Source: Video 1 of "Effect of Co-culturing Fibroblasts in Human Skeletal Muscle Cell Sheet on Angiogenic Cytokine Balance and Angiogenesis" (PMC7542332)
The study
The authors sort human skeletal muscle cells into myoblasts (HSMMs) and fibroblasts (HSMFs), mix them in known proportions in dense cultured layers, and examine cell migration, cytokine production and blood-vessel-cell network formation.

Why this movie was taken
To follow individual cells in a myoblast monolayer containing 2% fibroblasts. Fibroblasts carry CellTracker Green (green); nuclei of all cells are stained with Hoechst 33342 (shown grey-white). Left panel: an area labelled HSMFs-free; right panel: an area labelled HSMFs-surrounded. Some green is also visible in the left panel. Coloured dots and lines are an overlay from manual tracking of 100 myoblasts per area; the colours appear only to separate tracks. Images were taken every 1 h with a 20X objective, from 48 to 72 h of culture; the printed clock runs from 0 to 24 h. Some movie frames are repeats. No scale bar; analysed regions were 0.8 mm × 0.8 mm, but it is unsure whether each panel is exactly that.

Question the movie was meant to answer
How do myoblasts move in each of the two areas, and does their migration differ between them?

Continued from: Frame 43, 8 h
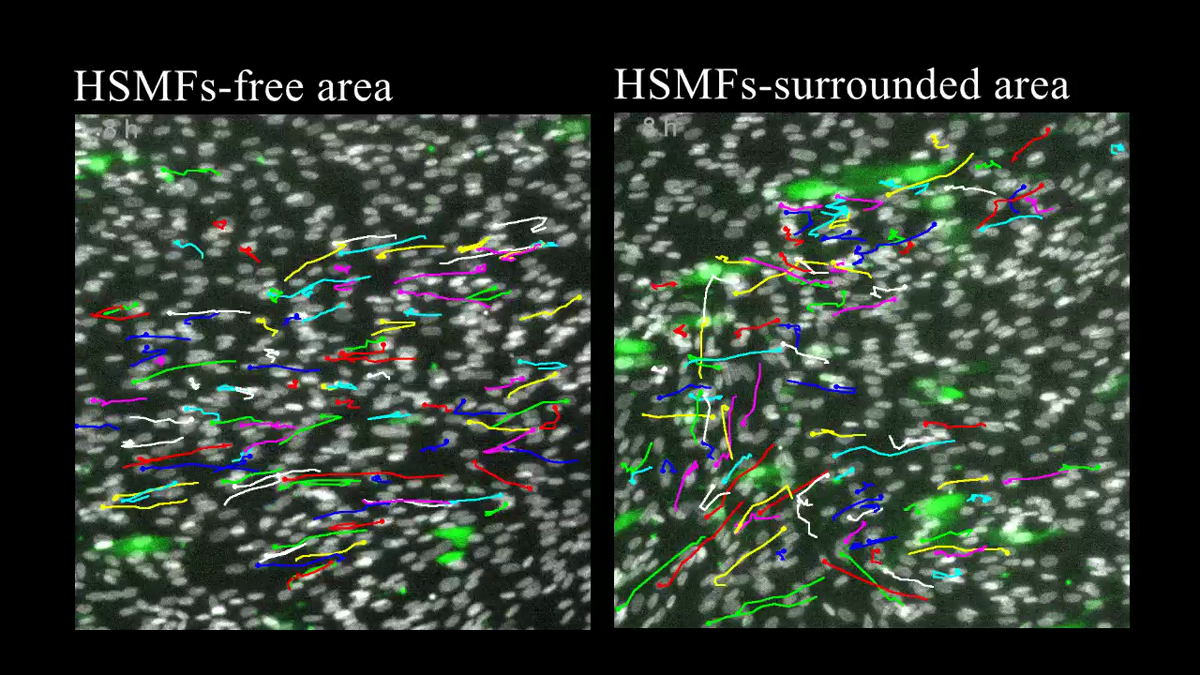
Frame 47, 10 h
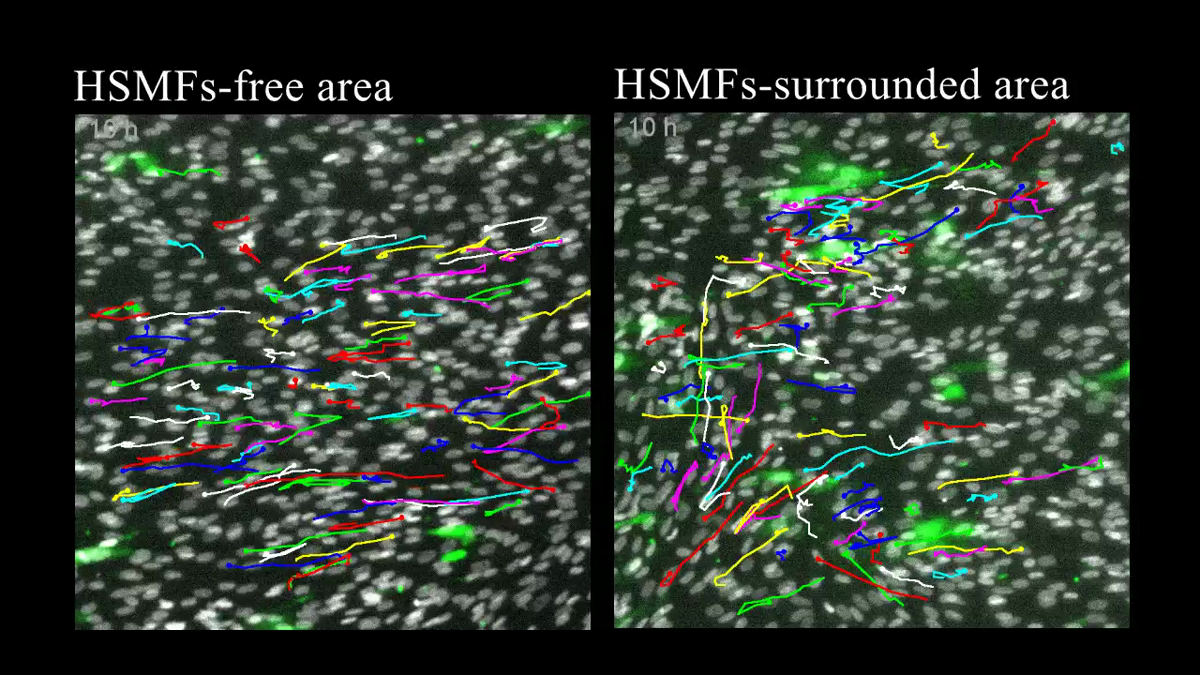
Around the upper fibroblasts, short-range co-movement recurs but with exceptions. The right-hand labelled cell appears to have slid toward its neighbour, and several myoblasts below the pair advance the same way. Yet one myoblast on their edge reverses and runs rapidly in the opposite direction, and another doubles back, so shared contact does not dictate polarity.

The left-hand fibroblasts move apart. The crosswise spindle's label now lies nearer the left margin, so it has probably slid that way. The labelled cell that had reached the head of the perpendicular lane is gone from there, and a compact one now sits farther along among the short, folded tracks. It is probably the same cell continuing inward, about six nuclear lengths in 2 h, but frames 2 h apart cannot confirm it. Those paths folded before it arrived, so it did not cause them.

Nearby, two perpendicular myoblasts resume travel on their old axis, while another runs straight across that group, so meeting cells of a different alignment does not always force a turn. In mouse C2C12 sheets, myoblast layers can glide over one another at right angles where alignment defects stay fixed, a process needing secreted matrix (PMC10019763). Such stacking is possible here, though tracks from different hours cannot show it. In the fibroblast-free area, movement still mostly follows one axis.

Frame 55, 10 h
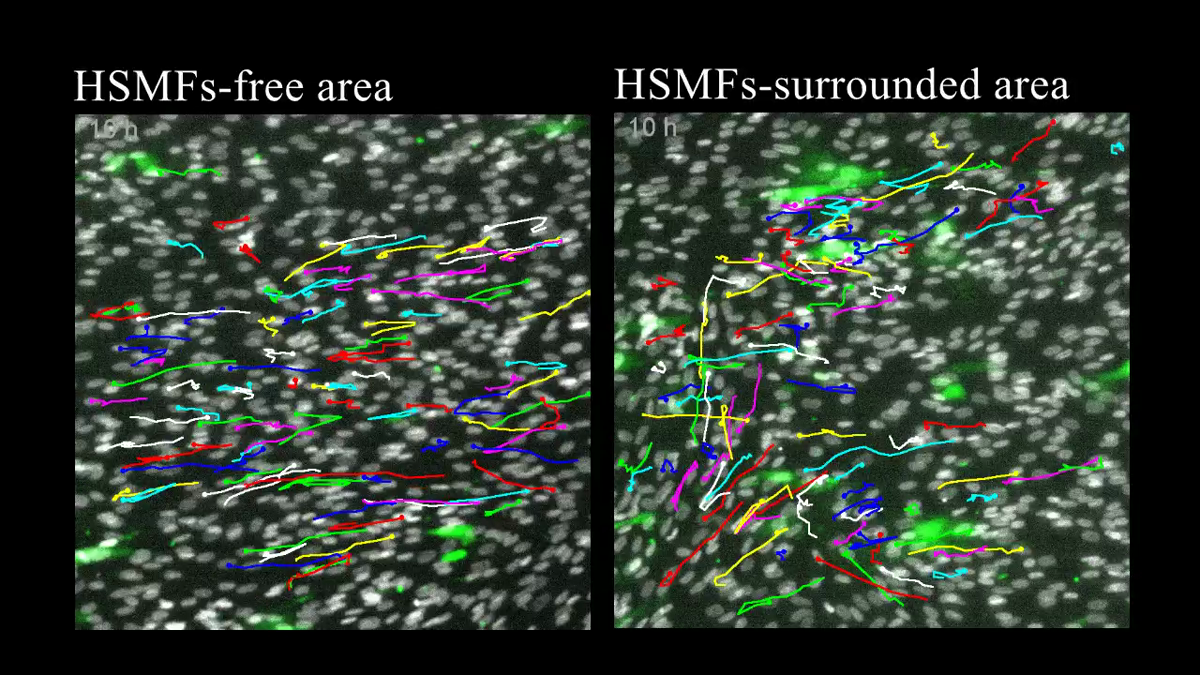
The sheet has not advanced: the clock still reads 10 h, and the myoblast nuclei, fibroblasts and tracks keep their positions, so this repeat says nothing about cells pausing.

The accumulated paths in the fibroblast-free area strengthen the idea that axis and polarity are controlled separately. Several myoblasts there have narrow hairpin paths, and one in the lower interior has shuttled back and forth along almost the same line. These cells repeatedly swapped front and rear but rarely turned sideways, as expected if aligned neighbours, or perhaps aligned matrix, confine them to a lane. Neural progenitor sheets behave similarly: those cells travel back and forth without a fixed head or tail, like the rods of a liquid crystal (PMC11923915). In the surrounded area, folded paths near the upper fibroblasts spread in more directions, so the axis itself seems less firmly held there, though local packing could also cause this.

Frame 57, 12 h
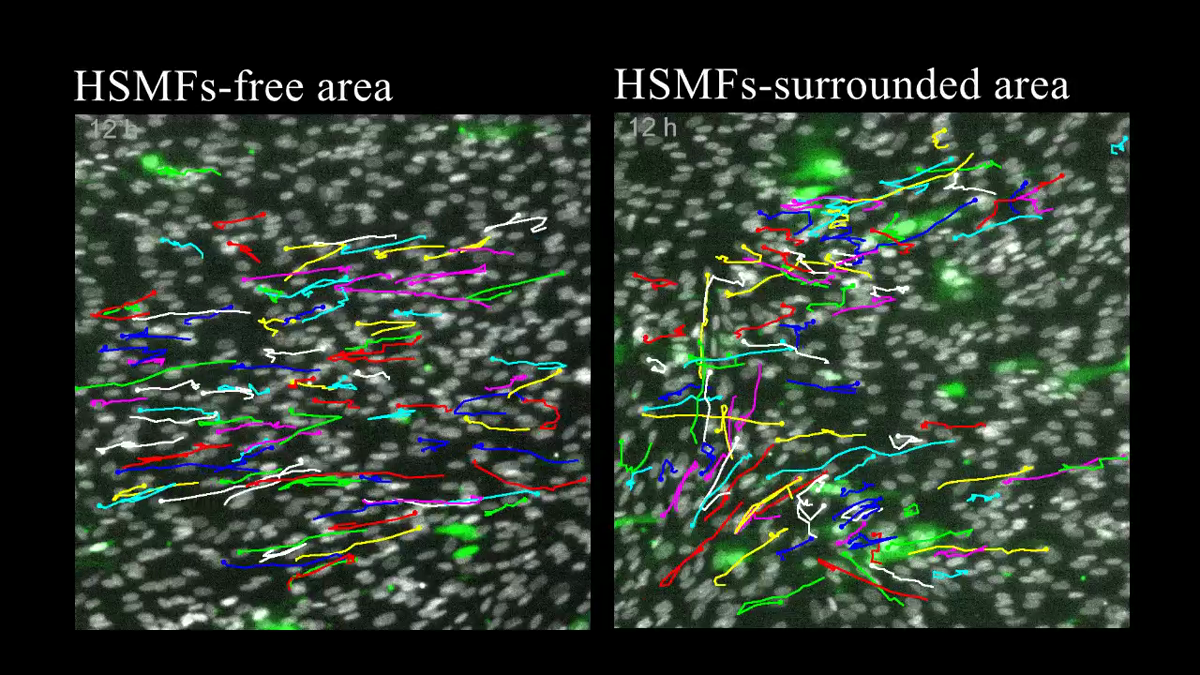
Probably the compact fibroblast that sat among the folded paths crawls out and lengthens into a spindle a few nuclear lengths away, though frames 2 h apart cannot prove it is the same cell. It lies along a route that a myoblast had already travelled by 10 h, so here the myoblast went first; both may follow one local axis or substrate cue. Nearby responses remain mixed: one tracked myoblast advances the same way, another runs back past the fibroblast, and a third turns aside. The upper pair shortens again, probably another retraction phase, while a rounder labelled cell appears to shift crosswise.

The myoblast crossing the left-hand perpendicular group continues straight. In the fibroblast-free area, cells still advance and reverse along their shared axis.

More long paths near the outer edge of both areas have disappeared from the overlay, as a few had by 6 to 10 h, probably because those cells left view. The remaining tracks may under-represent fast, persistent myoblasts.

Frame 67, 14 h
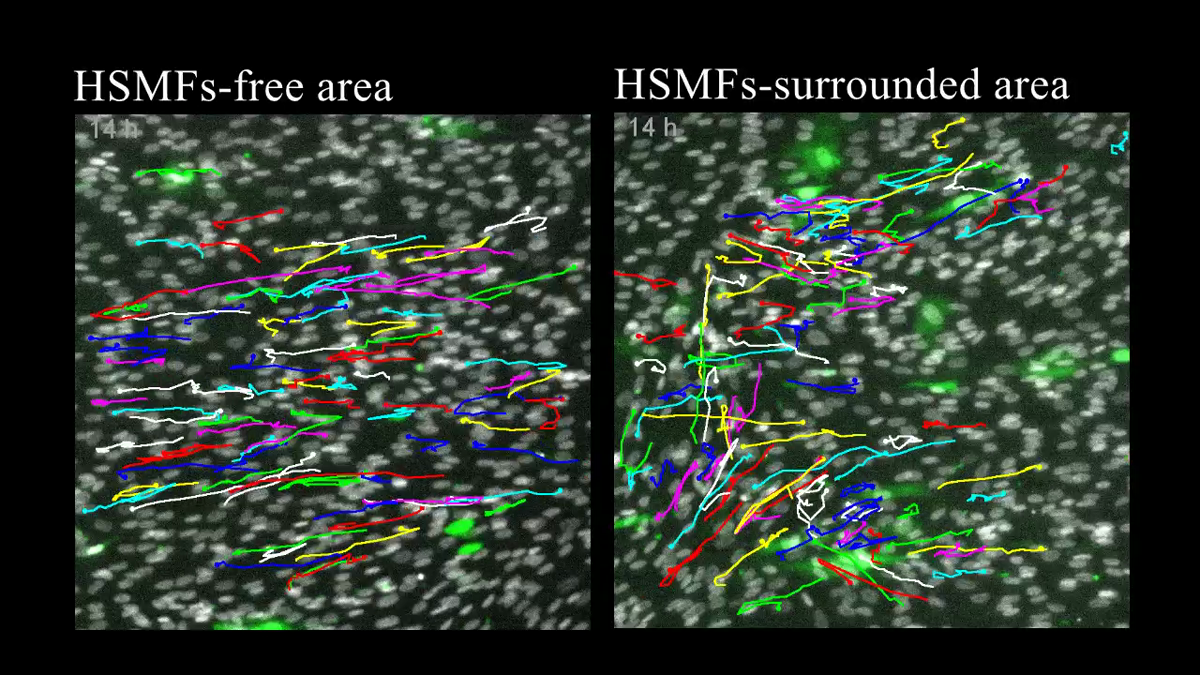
The upper fibroblasts show that movement and local guidance are only loosely linked. The right-hand one slides along its long axis, and the tracked myoblast just ahead of it keeps going the same way, but another myoblast nearby runs rapidly in the opposite direction, and many to the left of the pair spread away. Fibroblast contact or traction could support movement along a line, but it does not impose a direction. A rounder fibroblast below shifts crosswise to most nearby nuclei, so fibroblasts are not always bound by myoblast alignment. Another stretches from compact to spindle, probably starting a new crawl phase. Lower down, one myoblast's path closes nearly into a loop: plenty of motion, little net travel.

In the upper fibroblast-free area, the labelled cell that came in from the left and a tracked myoblast heading the other way pass each other, and neither turns. Fibroblast and myoblast thus share one axis while keeping opposite polarities, as passing myoblasts do. Elsewhere there, paths still lengthen along that axis.

Three more long tracks vanish, from both areas, after reaching the panel edge at 12 h. This strengthens the view that persistent cells are lost from the overlay by leaving view.

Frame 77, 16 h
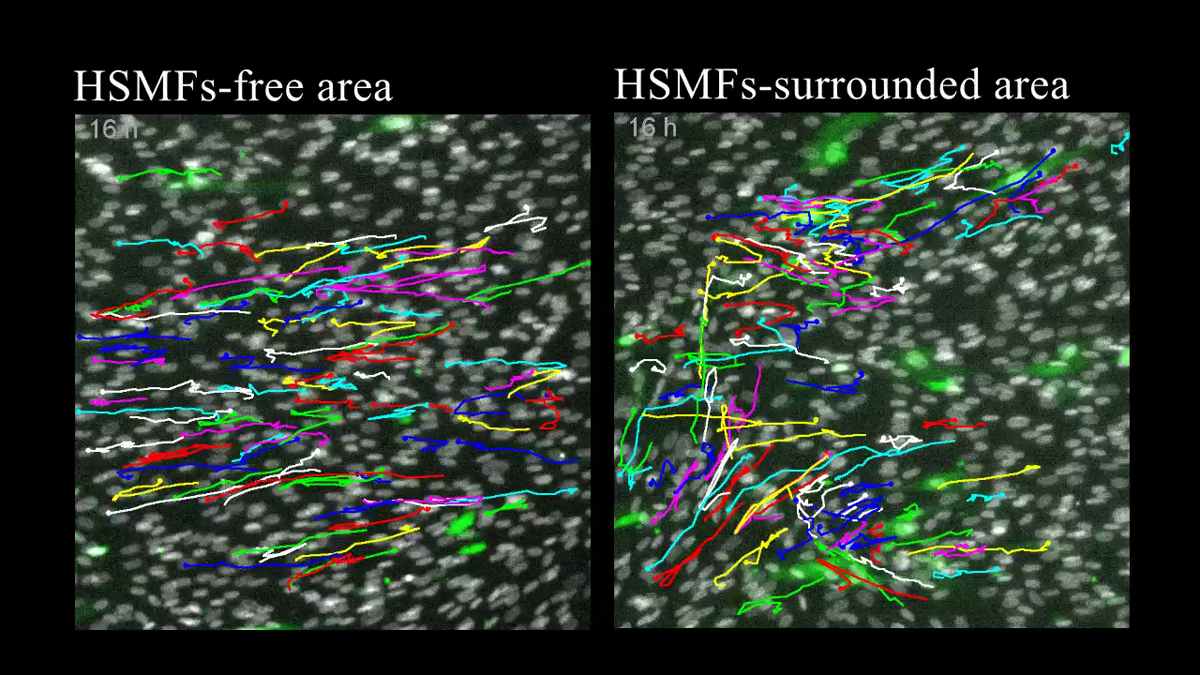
Around the upper right-hand fibroblast, myoblasts and fibroblast still travel together, and the order is informative. The fibroblast slides along its long axis into the spot where two tracked myoblasts lay at 14 h, while both move on ahead in the same direction. The myoblasts lead here, so the fibroblast is not pulling them along from in front; pushing, shared alignment or a common matrix cue remain possible.

Below, the rounder fibroblast keeps its crosswise course until it lies beside the spindle-shaped one, which has shortened. Contact between them may have triggered that retraction, but it could be an ordinary crawl phase. A myoblast just beneath the pair doubles back along its path, whereas others nearby show no shared response. Myoblasts left of the upper fibroblasts continue spreading away.

In the fibroblast-free area, many cells simply advance along the common axis, including several near its edge. A few more edge tracks vanish across the two areas, adding to the bias against cells that leave view.

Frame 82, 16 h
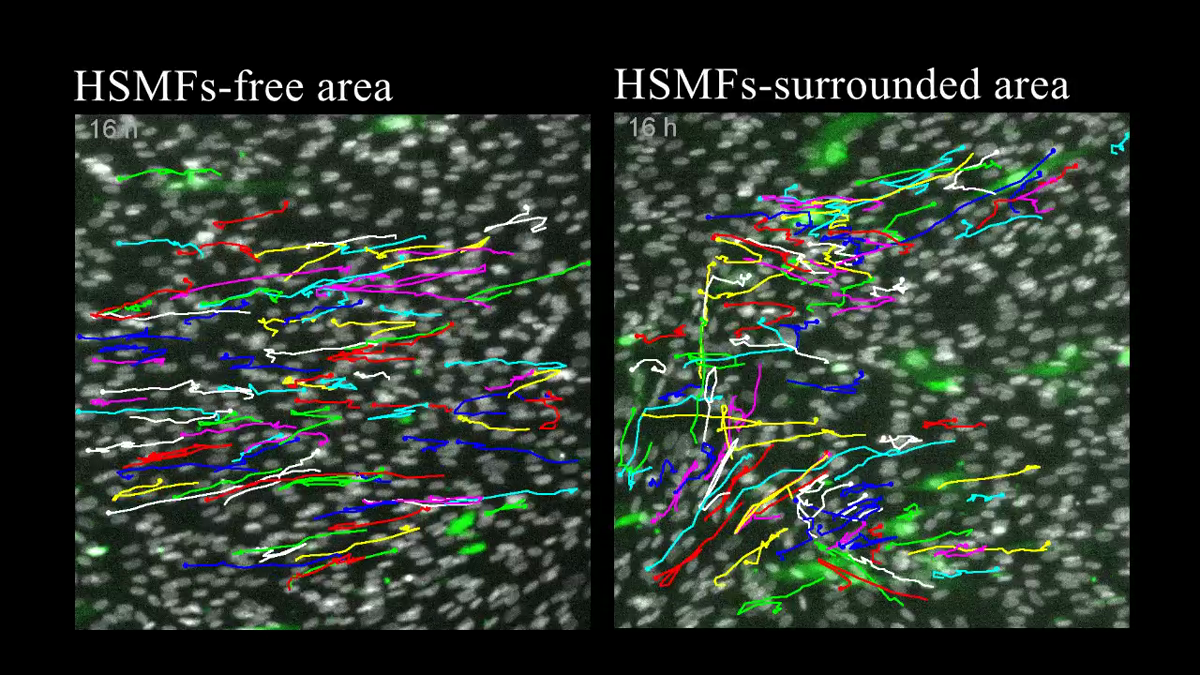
The sheet has not advanced: the clock still reads 16 h, and the myoblast nuclei, fibroblasts and tracks keep their positions, so this repeat says nothing about cells pausing.

The accumulated paths show that myoblasts respond to a change of local axis in more than one way. Around the left-hand perpendicular group in the surrounded area, a few paths bend through roughly a right angle where lengthwise and perpendicular routes meet, while at least one other runs almost straight across. Turning is therefore common there but not obligatory. Whether a cell turns probably depends on its own polarity and immediate contacts when it arrives. No comparable perpendicular lane appears among the tracked cells in the fibroblast-free area, only an isolated crosswise path near its right margin. Some bends lie away from any labelled cell, so current fibroblast contact cannot explain them all; deposited matrix or inherited packing could.

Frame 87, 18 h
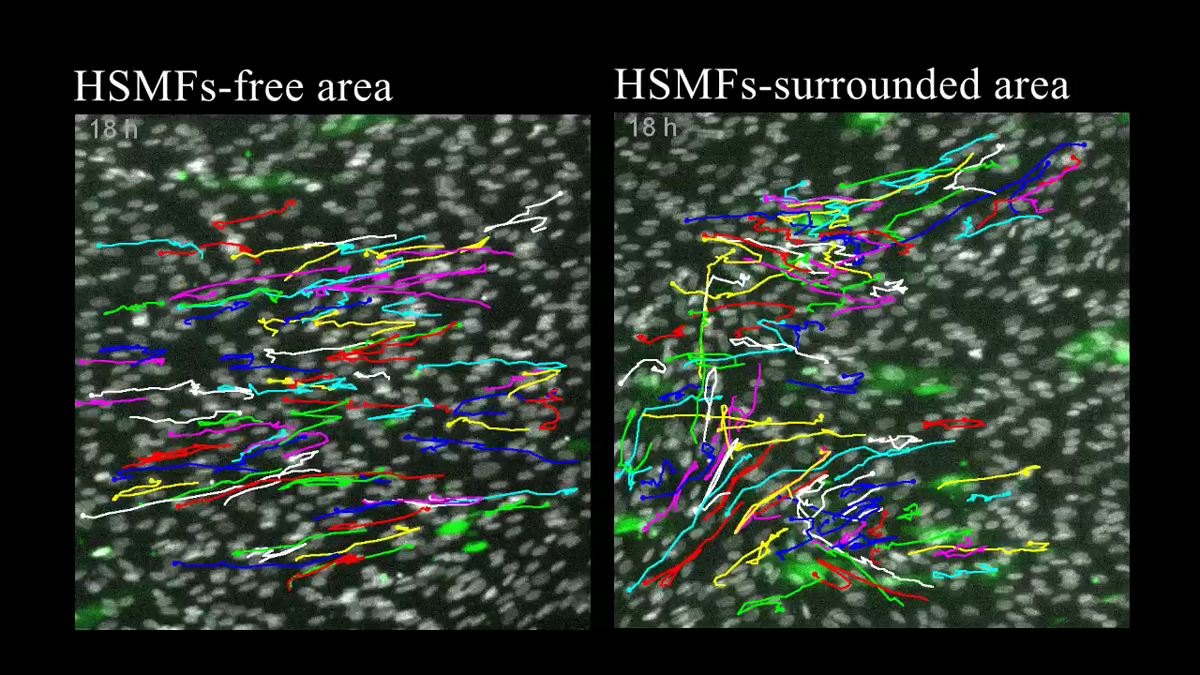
The upper convoy loses its fibroblast, and the myoblasts ahead of it keep moving without it. The labelled spindle behind the leading myoblasts is no longer where it was, leaving only faint label nearby; it probably crawled out of view, though a move out of focus is possible. The farthest myoblast still advances, bending onto a more lengthwise course, a second creeps forward, and a third turns back slightly. Their own polarity and neighbours therefore seem enough to sustain travel, which weakens the idea of pushing from behind.

Lower down, the rounder fibroblast that had been moving crosswise now spreads beside its spindle-shaped partner, roughly along the local nuclear axis, so contact or crowding may align fibroblasts too. Another slides toward a labelled cell at the edge. Below them, a myoblast reverses again, shuttling along one line much as hairpin cells do in the fibroblast-free area.

There, movement keeps to the common axis, but several more tracks near the edge vanish, deepening the bias against cells that leave view.

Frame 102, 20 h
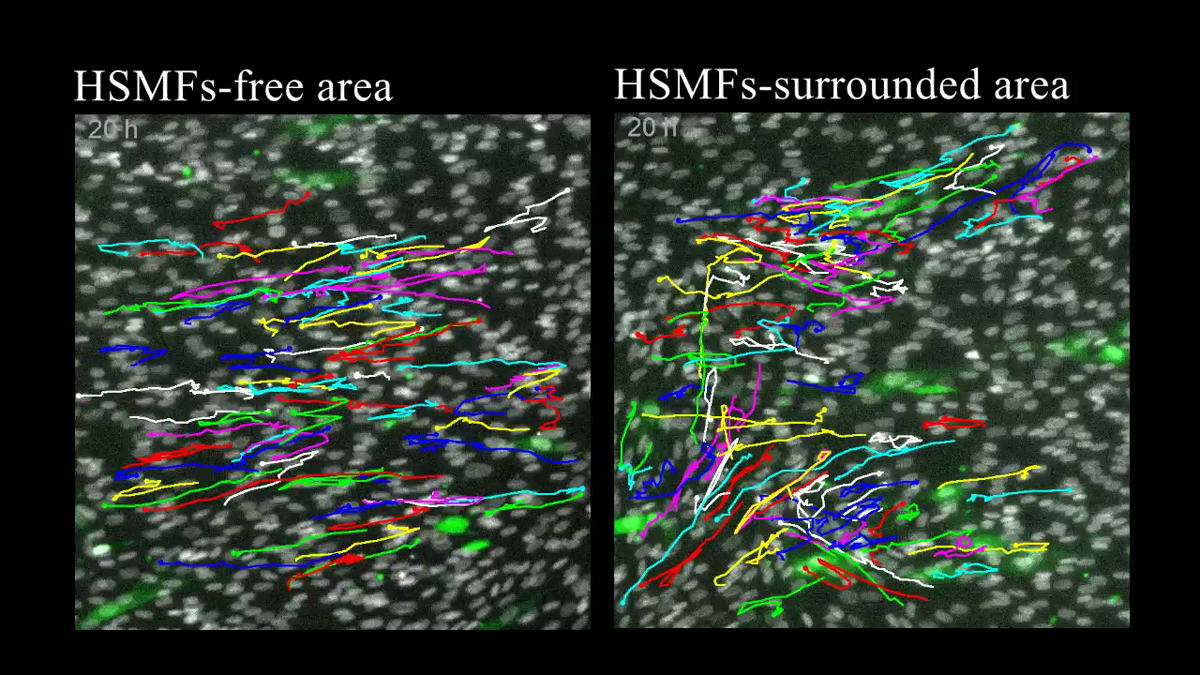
The myoblasts switch between lingering and running even when their surroundings look similar. In the lower surrounded area, one that had covered little ground runs about four nuclear lengths along the local axis, away from a labelled cell, while its parallel neighbour hardly advances. A shared fibroblast signal would not easily explain this split, so the difference probably lies in each cell's own polarity, adhesion or immediate contacts. Below them another myoblast doubles back, and a third bends away from its earlier course.

Fibroblasts are now entering more of the fibroblast-free area. Along its top, the labelled cell that arrived by 8 h slides on as a long spindle, while the other upper one keeps going the opposite way, each along the myoblasts' axis. A third extends as a spindle into the lower left corner, and one at the opposite margin seems to move inward, close to tracked myoblasts. The two areas therefore grow less distinct in fibroblast exposure. Myoblasts there show no shared turn, still advancing or making hairpins on the common axis. Even near the upper pair, present for 12 h, tracked myoblasts keep that axis. More edge tracks disappear in both areas.

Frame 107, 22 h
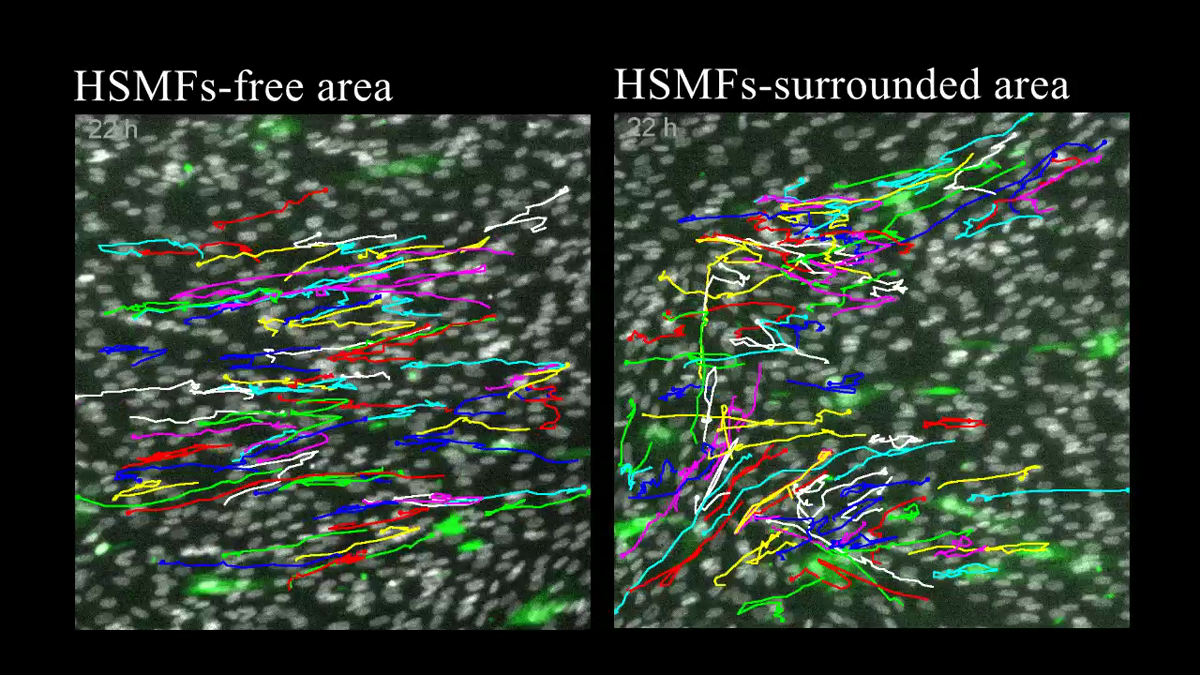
The lower myoblast that began running by 20 h holds its polarity, advancing about three nuclear lengths straight to the panel edge, while its parallel neighbour still lingers. Its speed is therefore a sustained state rather than a brief burst, supporting differences between individual cells. Below it, the myoblast that had doubled back continues in reverse as the nearby labelled fibroblasts appear to shift the opposite way, so close contact again fails to set direction.

Higher up, two adjoining fibroblasts separate: one slides away while the other shortens into a compact spindle. A tracked myoblast next to the departing cell turns back and travels with it, staying ahead. As in the earlier convoy, this fits shared guidance or pushing better than pulling from in front.

In the fibroblast-free area, the lower-left spindle probably slides farther inward, and another labelled cell enters at the opposite lower corner. The upper pair also keeps moving in opposite directions. Nearby myoblasts show no common turn and still keep to their axis. In the lower part exposure is recent, but the upper fibroblasts have been there for many hours, so the established alignment probably dominates.

